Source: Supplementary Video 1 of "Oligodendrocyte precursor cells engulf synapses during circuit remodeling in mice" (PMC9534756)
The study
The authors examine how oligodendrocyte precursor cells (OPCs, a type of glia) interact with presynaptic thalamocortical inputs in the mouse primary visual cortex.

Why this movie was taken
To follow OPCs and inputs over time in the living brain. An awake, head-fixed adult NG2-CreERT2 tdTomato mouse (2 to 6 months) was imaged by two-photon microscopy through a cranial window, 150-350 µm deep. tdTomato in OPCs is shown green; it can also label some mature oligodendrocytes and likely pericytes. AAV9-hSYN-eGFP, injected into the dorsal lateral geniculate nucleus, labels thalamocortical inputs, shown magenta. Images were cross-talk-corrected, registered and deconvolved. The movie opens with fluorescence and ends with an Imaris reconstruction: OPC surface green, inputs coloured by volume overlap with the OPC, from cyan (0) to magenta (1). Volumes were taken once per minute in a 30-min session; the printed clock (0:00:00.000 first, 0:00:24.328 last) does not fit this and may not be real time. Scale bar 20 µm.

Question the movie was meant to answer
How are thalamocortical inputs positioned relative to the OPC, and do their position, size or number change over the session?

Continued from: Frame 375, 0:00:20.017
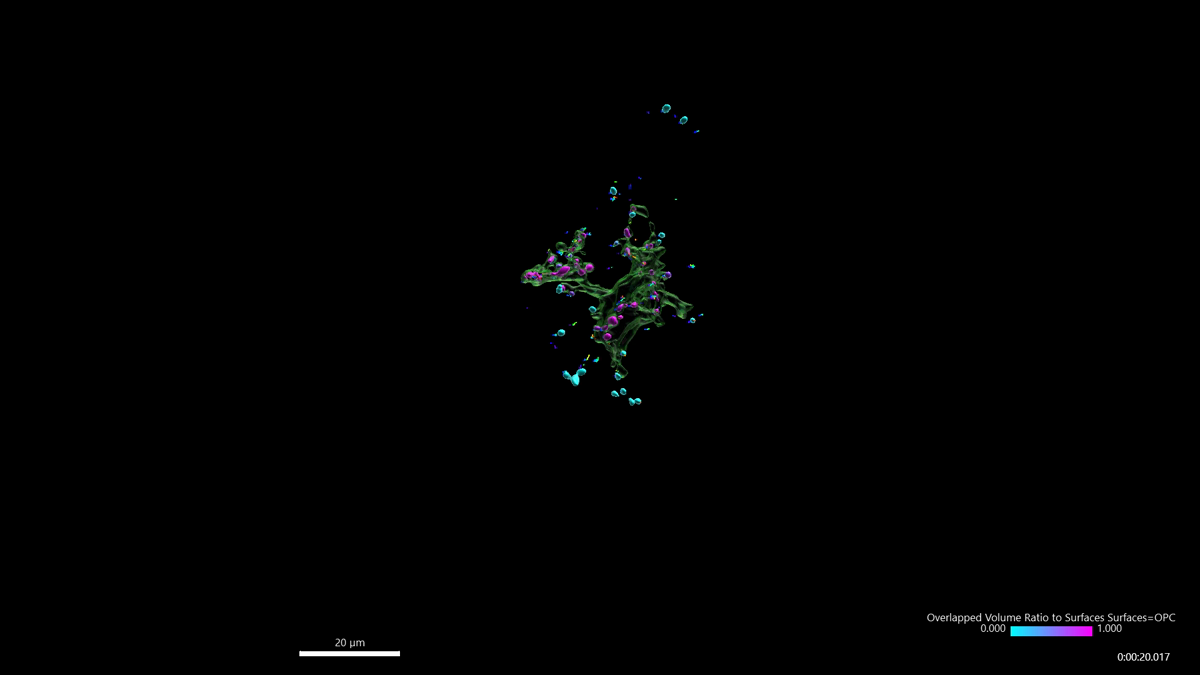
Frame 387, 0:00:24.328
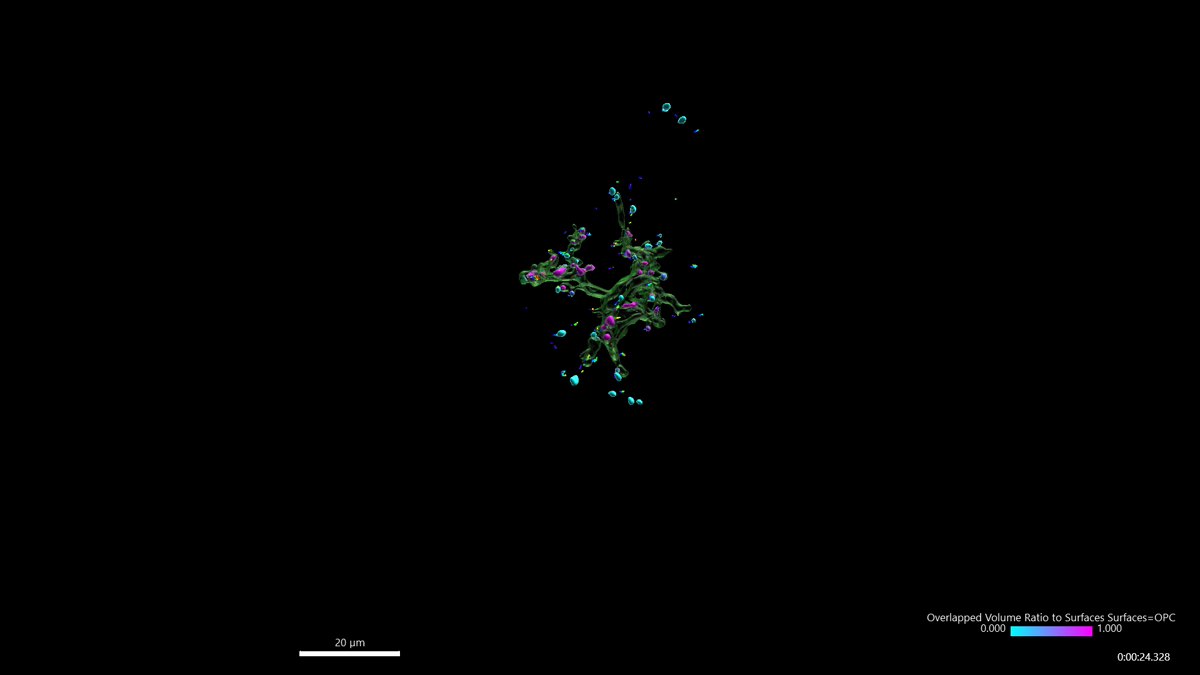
The OPC keeps its soma and thick branches in the 25th one-minute volume of the session, while its thin processes still come and go around inputs that barely shift. A short upper branch, missing at 0:00:20.017, is traced again one volume later and reaches roughly 10 µm toward an input at its former tip; a second upper branch beside it drops out. It stays through the visible OPC views, so real extension is possible, though dim-process tracing could do the same. The long upper branch lost early in the session has not returned, and its distal inputs remain isolated.

The chain below the soma scores high, then near zero without moving far; at the end most of it is no longer outlined and a short OPC process reaches its upper part. This supports an axon whose score depends on the process traced beside it, not lasting uptake. When the OPC surface disappears again at about 0:00:23, every input, even the most distant, turns high-overlap, confirming those scores are invalid.

High-overlap inputs in the side branch and lower soma persist, so inputs probably lie beside, against and perhaps inside one OPC, largely stable so far. Their apparent number and size fluctuate with detection, and no engulfment event is seen; proving internalisation needs finer resolution, such as electron microscopy.

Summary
The OPC extends branched, probably surveying processes through dense thalamocortical axons, whose boutons carry visual input into cortex. The clock advances about one second per volume to 0:00:29, so each second probably stands for one minute. During the fluorescence pass, shown forward and then replayed backward, the OPC's soma, main branches and recognisable bead rows stay in place. Two one-volume fillings of the soma, near 0:00:08 and 0:00:19, occur together with changes in neighbouring cells and are probably depth shifts. Fine tdTomato processes dim to roughly half across the whole field by the end. A full rotation of the first volume (0:00:00.000) shows inputs surrounding the cell in depth, while many apparent overlaps come apart. The reconstruction shows low-, intermediate- and high-overlap inputs mingled on one cell. As its clock advances (0:00:00.254 to 0:00:29.000), high-overlap inputs recur in the thick side branch and lower soma. The long upper branch is lost in steps by 0:00:04.207, while its distal inputs remain but score near zero. The visible area of the traced arbor falls by about 60% by the end, following the tdTomato dimming, so this is probably lost signal more than retraction. At about 0:00:19 and 0:00:23 the OPC surface is missing for one volume each and inputs turn high-overlap, so those scores are invalid. No division or clear engulfment event is seen.

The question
Partly answered. The reconstruction places inputs beside the OPC, against its surface and partly or largely within its traced volume. High overlap fits internalisation, but axial blur and surface thresholds prevent proof. Positions look largely stable: about half of bright eGFP spots can be matched in place after sixteen volumes, against a tenth by chance, and the probable movement tracks are only about 1 µm long. Inputs in the side branch, the lower soma and the chain below it reappear in nearly the same places. Number and size are less certain. High-overlap inputs vary from about two dozen at the start to almost none near 0:00:08, and are fewer at the end, as the traced OPC surface shrinks. No growth, shrinkage or removal of an individual input can be separated from variable detection. Changes in overlap therefore cannot be read as uptake or release.

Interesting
First, high-overlap inputs recur in the thick side branch and lower soma. These may be sites of retained cargo or lasting contact. Electron microscopy of young mouse visual cortex finds phagolysosomes holding axon fragments inside OPC processes (PMC9889886), so retained cargo is plausible. I am moderately sure of the pattern, less of its cause, since thicker regions enclose more volume and fade last. Correlated electron microscopy and lysosomal staining could test it. eGFP dims in acid, so a pH-resistant tag could reveal cargo that this label misses.

Second, the chain below the soma switches repeatedly between high and near-zero overlap, often from one volume to the next, without moving far, as the traced process beside it appears and disappears. The OPC may touch boutons repeatedly without removing them. Confidence is low, because tracing flickers. Faster imaging with a brighter, membrane-targeted OPC label, plus axonal calcium imaging, could test whether contacts are real and follow activity.

Third, the OPC cups an unlabelled, axon-poor hollow that reappears after rotation. It may be a satellite cell against a neuron, a position common for OPCs in visual cortex (PMC9889886). I am fairly sure the space is real, but not what fills it; a neuronal nuclear stain or electron microscopy would identify it.

